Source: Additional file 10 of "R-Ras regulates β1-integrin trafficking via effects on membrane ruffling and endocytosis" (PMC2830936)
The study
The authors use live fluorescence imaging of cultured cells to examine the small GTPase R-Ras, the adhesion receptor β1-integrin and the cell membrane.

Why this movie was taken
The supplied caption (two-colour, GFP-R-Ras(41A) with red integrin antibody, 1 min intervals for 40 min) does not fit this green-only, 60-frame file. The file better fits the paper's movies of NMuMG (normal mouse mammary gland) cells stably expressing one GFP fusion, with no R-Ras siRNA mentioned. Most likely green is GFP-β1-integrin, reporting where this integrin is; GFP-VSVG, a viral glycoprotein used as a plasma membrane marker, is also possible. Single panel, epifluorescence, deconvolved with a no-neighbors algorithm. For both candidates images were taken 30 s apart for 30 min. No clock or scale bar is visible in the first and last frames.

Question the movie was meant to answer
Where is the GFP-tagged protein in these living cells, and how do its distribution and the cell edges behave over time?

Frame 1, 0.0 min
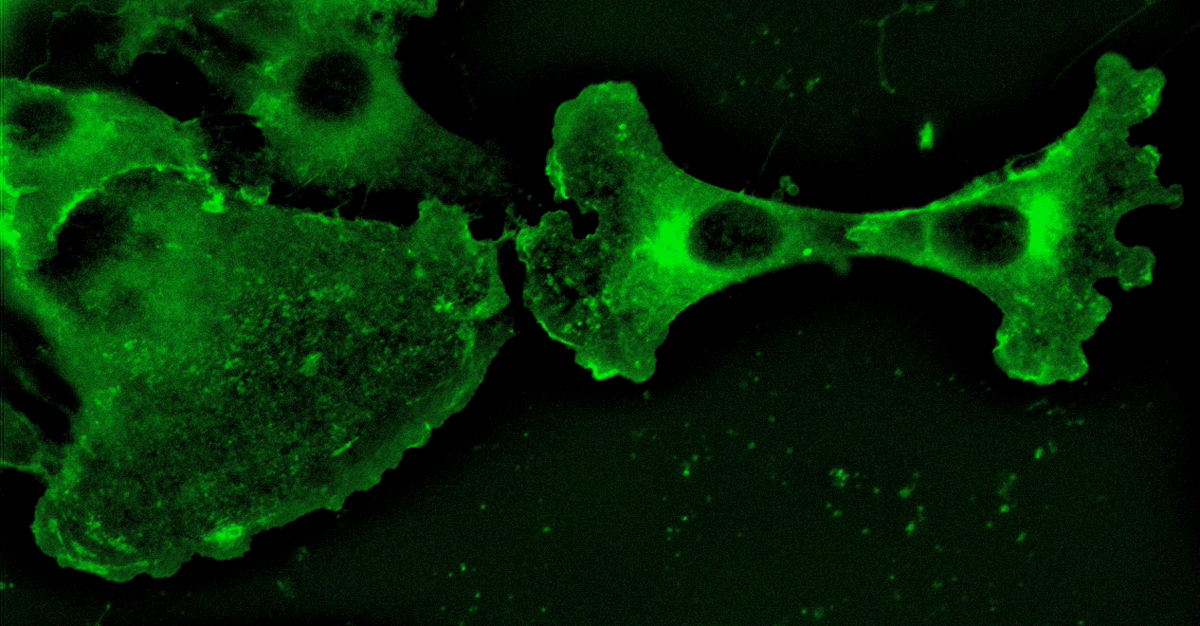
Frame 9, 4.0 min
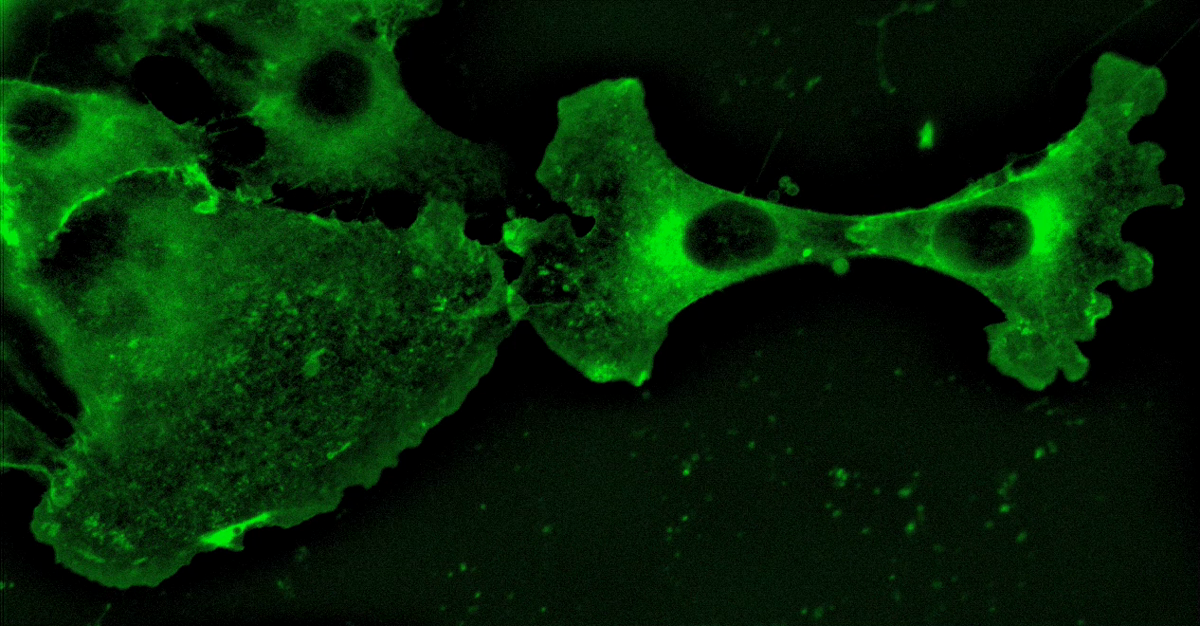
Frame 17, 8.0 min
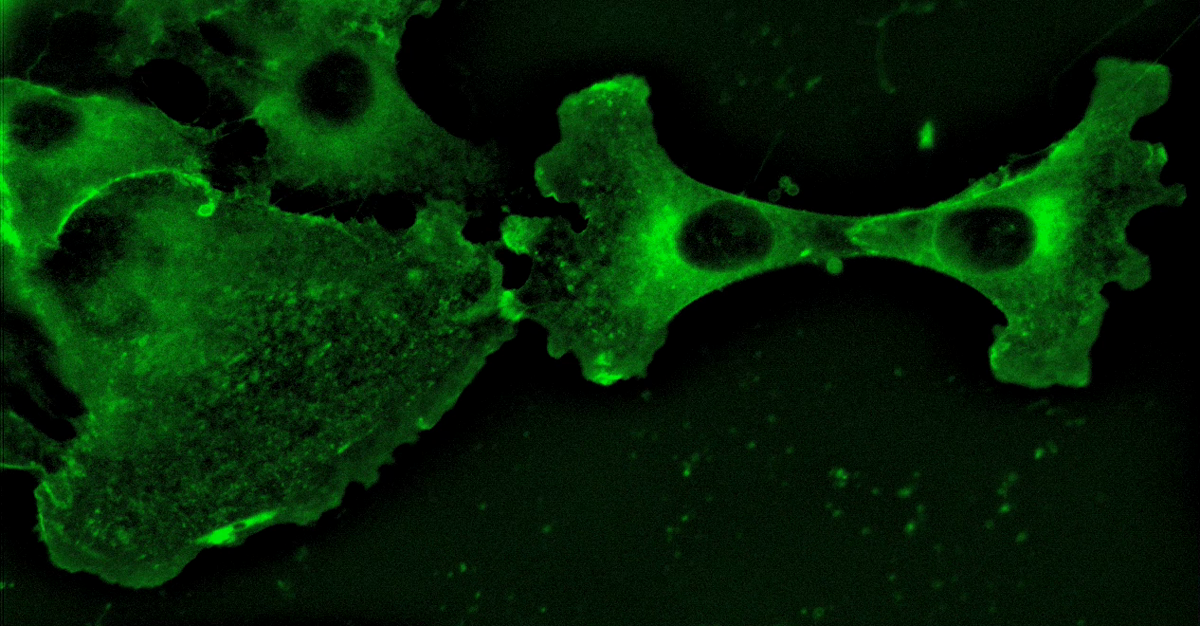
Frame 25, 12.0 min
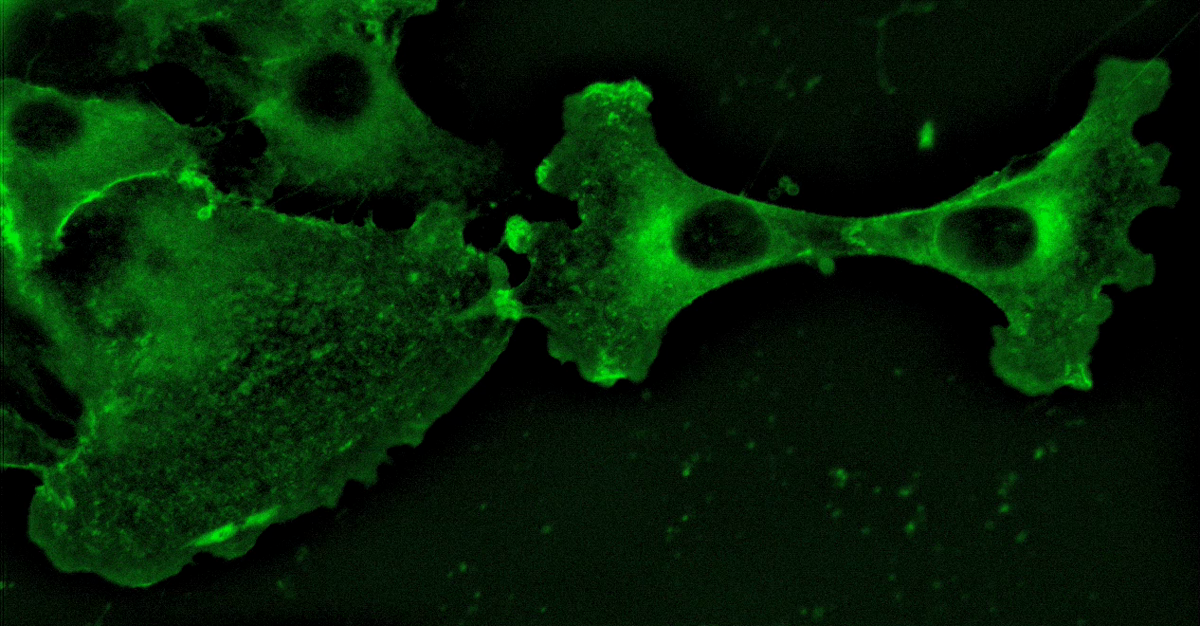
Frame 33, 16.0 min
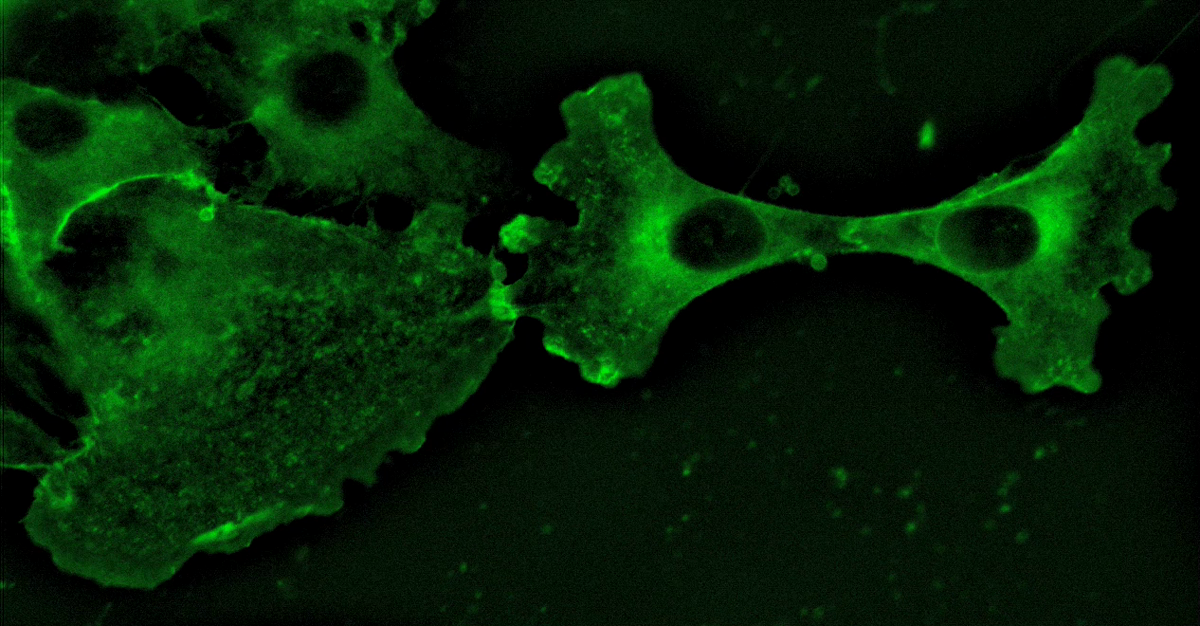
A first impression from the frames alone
Round GFP-positive body travels along the bridge toward the near cell, relative to seam and nucleus. Seen: a small round body starts beside the bridge seam and ends clearly on its near-cell side. By eye it moves about 0.4 to 0.5 of a nuclear length, more than the near nucleus or the seam, so bulk stretching alone does not obviously carry it. Known: midbody remnants can stay on the surface and be inherited by one daughter cell. Guess: if the pair are sisters, this may be a remnant carrying the GFP protein and being drawn to one daughter. A membrane bleb carried by cortical flow is the main alternative.

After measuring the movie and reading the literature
Surface blob slides along a bridge edge
In one pair of joined mammary cells, one small round body on the edge of the bridge slides toward one cell faster than that cell's nucleus or the seam, apparently together with the thin rim of cell edge beside it, but what the body is cannot be told from this movie.

Untested first: there is no midbody, tubulin or actin marker and no mitosis in the record, so neither what the body is nor what drives it could be tested. The count is one body in one cell pair, with no independent repeat in four other movies, none of which offers a separating pair.

Seen: two cells joined by a wide bridge pull apart over 30 min. A round GFP-positive body on the open side of the bridge moves 45.5 px toward the near cell, against 28 px for that cell's nucleus and about 17 px for the seam. Drift is about half a pixel. Its fractional position between the nuclei falls from 0.43 to 0.31, which excludes uniform stretching, although for the first 4 min it is flat. Relative to the near nucleus the gain is only about 0.2 of a nuclear length. The first reader's observation stands.

Does the edge carry it? My first edge measurement included the body itself, so I repeated it with the body masked. The outermost rim ahead of the body moves at -1.5 px/min (-1.75 to -1.25), compatible with the body at -1.73. A small bump ahead visibly holds its offset, most cleanly in frames 13-33. Against this, the rim behind moves at -1.25, layers 4 px deeper at -1.0, and only 1 of 3 hand-followed edge features keeps pace. Rim correlations are about 0.5. A bright interior spot stays fixed while the body passes it, but a fragment from that spot moves left and merges with the bump later. The opposite edge is not demonstrably slower at the same position. I therefore favour carriage by a thin outer rim at about 55%; sliding over the surroundings (30%) remains open.

Identity is a separate, open question. The body holds its width for 30 min, unlike an ordinary bleb. A midbody remnant is possible (25%), but the bridge is 36-47 px wide, the body would be large for a remnant, and nothing marks it. A stalled bleb, attached vesicle or debris is likelier.

S11 is an inset of this recording, so the green protein is very probably GFP-b1-integrin. The paper treats ruffles and does not mention the body in the passages read, Fig 7, or the S12 and S13 panels. The nearest opened paper, PMC7873843, describes proven remnants moving over a daughter's apical surface. What is left is a single unmarked example on a free bridge edge. Filming from mitosis with MKLP1 or CEP55 and an actin marker would decide it.

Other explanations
TRANSPORT. Body slides over its surroundings, by its own attachment to moving cytoskeleton or by rolling: about 30% (raised from under 5%), because layers 4 px deeper and the rim behind lag it. Non-uniform bridge stretching or retraction of the rear edge: about 15% as a separate cause, and it overlaps the best reading; the bridge narrows from about 47 to 36 px (x 880). Uniform stretching between nuclei: rejected (fraction 0.43 to 0.31). Body on the substrate or stage drift: rejected.
IDENTITY (separate question, untested). Stalled bleb, attached vesicle or debris: about 65%. For: smooth round outline, signal close to cytoplasm when in focus, persistence. Against an ordinary bleb: no growth and retraction in 30 min. Midbody remnant: about 25%. For: starts beside the seam, compact, lasts 30 min; remnants can stay on one daughter and move over it. Against: kinship unknown, bridge 36-47 px wide against a body of about 15 px, far wider than an abscission bridge; about 2-2.8 um if the nucleus is 11.5-15 um (inference; Fig 7A scale bar, another cell), large for a remnant; no marker. Out-of-plane fold or other: about 10%. The radial profile shows no clear hollow shell, so filled versus membrane-only is undecided.

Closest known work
Nearest, opened: PMC7873843 (review) - a midbody remnant inherited by one daughter moves over its apical surface from edge to centre. Same: a surface-attached body moving over one cell. Differs: proven remnants in polarised epithelium; here identity is unproven and the path is the free edge of a bridge. PMC6639393 (opened): extracellular midbodies bound through phosphatidylserine and integrins, then engulfed; differs in integrin (alphaV) and in uptake rather than edge movement. PMC5823655 (opened): daughters pull on and break a bridge; no body carried along it. PMC3989058 (opened; bleb review): bleb growth and retraction; passages read give no 30-min bleb travelling along an edge. Search abstracts only, not opened: PMC7994562, PMC8253594, PMC7588466, PMC5058720. What is left as new: one unmarked body moving along one bridge edge, with part of the outer rim keeping pace.

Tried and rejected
Stage drift and uniform stretch rejected. No repeated or spliced frames suggested by frame differences. Withdrawn from my first version: edge velocities of -1.5 at x 800 and 830, because the windows included the body; the slower-opposite-edge claim, not upheld at the body's position; the statement that features ahead and behind both keep pace, since only the one ahead does; the 24-min constant gap as one feature, since the bump merges with another fragment after about frame 33. The first interior-spot track used a 797-815 px search window; the unconstrained search upheld the fixed spot but also found a fragment moving left from it. Band correlations in the interior were mixed, and several strips in a check gave correlations below 0.4 and are not relied on.

